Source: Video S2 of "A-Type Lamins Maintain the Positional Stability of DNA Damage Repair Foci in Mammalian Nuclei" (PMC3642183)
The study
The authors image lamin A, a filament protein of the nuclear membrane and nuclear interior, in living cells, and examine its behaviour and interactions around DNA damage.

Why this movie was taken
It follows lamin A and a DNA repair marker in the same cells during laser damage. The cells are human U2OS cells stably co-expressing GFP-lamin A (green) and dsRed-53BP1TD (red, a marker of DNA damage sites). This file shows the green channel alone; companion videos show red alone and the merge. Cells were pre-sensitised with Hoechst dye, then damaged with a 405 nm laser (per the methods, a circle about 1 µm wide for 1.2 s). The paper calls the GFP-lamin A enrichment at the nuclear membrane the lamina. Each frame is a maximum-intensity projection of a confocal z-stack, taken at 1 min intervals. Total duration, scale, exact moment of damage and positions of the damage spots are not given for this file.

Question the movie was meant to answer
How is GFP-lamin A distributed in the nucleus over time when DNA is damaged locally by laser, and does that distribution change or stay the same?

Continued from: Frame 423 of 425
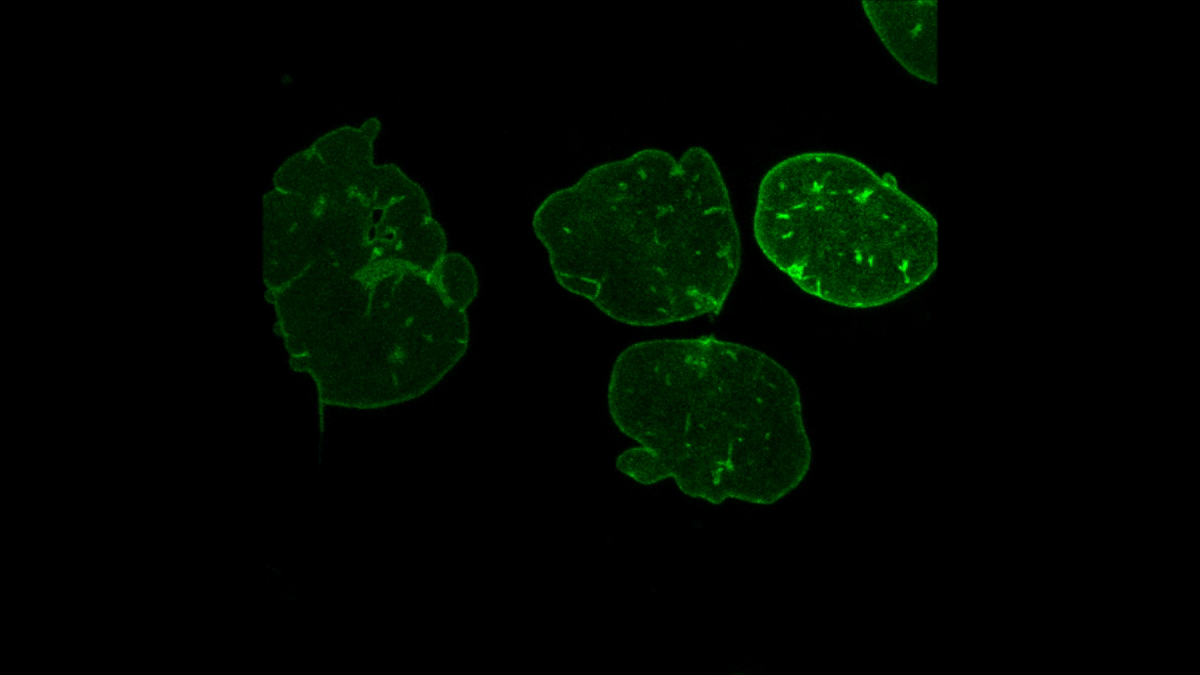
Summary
Lamin A forms an elastic filament shell beneath the nuclear envelope, and a fainter GFP-lamin A signal also fills the interior. The file holds each 1 min time point for four or five frames, so its 99 distinct images cover about 98 min. Over that time the nuclei moved and bent while their lamin pattern held. Rims stayed continuous, and most rods, patches and folds kept their relative positions. The tailed nucleus drifted with its lobes intact, and its tail swung upright. The middle nucleus turned a few degrees one way by 37 min; after 73 min it turned about 20 degrees back while the lower nucleus turned about 18 degrees the opposite way, with its corner and the lower nucleus's fold staying together.

The largest lamin change was in the brightest nucleus. Its envelope buckled into a long fold within about a minute at 54 min (frame 233). The fold was strongest near 80 min, weakened, partly recovered, and vanished within about a minute at 92 min (frame 396). The rods and patches beside it remained, so elastic bending is more likely than lamin assembly and disassembly. Its small bleb flattened and rounded up several times. Lamin A in the interior dimmed by about a third or more and 53BP1 by over 40%, probably through photobleaching.

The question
GFP-lamin A stayed concentrated at the lamina, with a weaker interior signal, and its overall distribution did not visibly change. The companion 53BP1 movie, which matches this one image for image, supplies the laser spots. One 53BP1 patch grew in each of the four whole nuclei from the first minutes, reaching about nine times the nuclear level in the middle nucleus. Lamin A at the patches in the middle and lower nuclei stayed level with its surroundings, and the tailed nucleus showed no clear rise. In the brightest nucleus the patch lay over a pair of lamin rods already present in the first frame, so its lamin signal is hard to read. Two rods beside it brightened early and later faded, probably through tilt. The fold was long and reversible, and its main part was not filled with 53BP1. The movie therefore supports a stable distribution after local damage. Its limits are that damage had probably already occurred by frame 1, so there is no before image, and that projection could hide small local changes. Stable fluorescence also does not rule out molecular exchange or lamin A interactions at damage sites. In other cells, FRAP found about 80% of lamin A at the rim immobile [PMC539277]. Lasers aimed at the envelope itself can bring lamin C, and later lamin A, to ruptures [PMC9617480]; nothing like that is seen here.

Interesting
First, the brightest nucleus's fold formed and vanished within single minutes, yet lasted about 38 min between the same patch and rods. These may be stiff points that guide buckling under cytoskeletal load. One end reached that nucleus's laser spot, so damage could have contributed, but only one of four hit nuclei did this. Another of the paper's movies shows fainter lamin lines coming and going in a different damaged nucleus. I am confident the fold is reversible, but its cause is a guess. Actin or LINC-complex disruption, with z-resolved imaging and undamaged controls, would test it.

Second, the middle nucleus's corner and the lower nucleus's fold moved together, even when the nuclear bodies did not, and the two nuclei counter-rotated about that point. The companion movie shows a beaded strand of 53BP1 signal crossing the gap at the time points examined from start to end. A leftover chromatin bridge from division is now the best explanation, and I am fairly confident of the link but not of its contents. Staining DNA, BAF and actin, then cutting the strand by laser, would test it.

Third, the tailed nucleus kept small lamin-bordered gaps throughout. Both lamin A and 53BP1 fall to a small fraction of the interior level there. Because a maximum projection would show signal at any height, the gaps probably pass right through the imaged depth as channels, perhaps left by faulty division. Full z-stacks with membrane and cytoplasmic markers would show whether cytoplasm passes through.

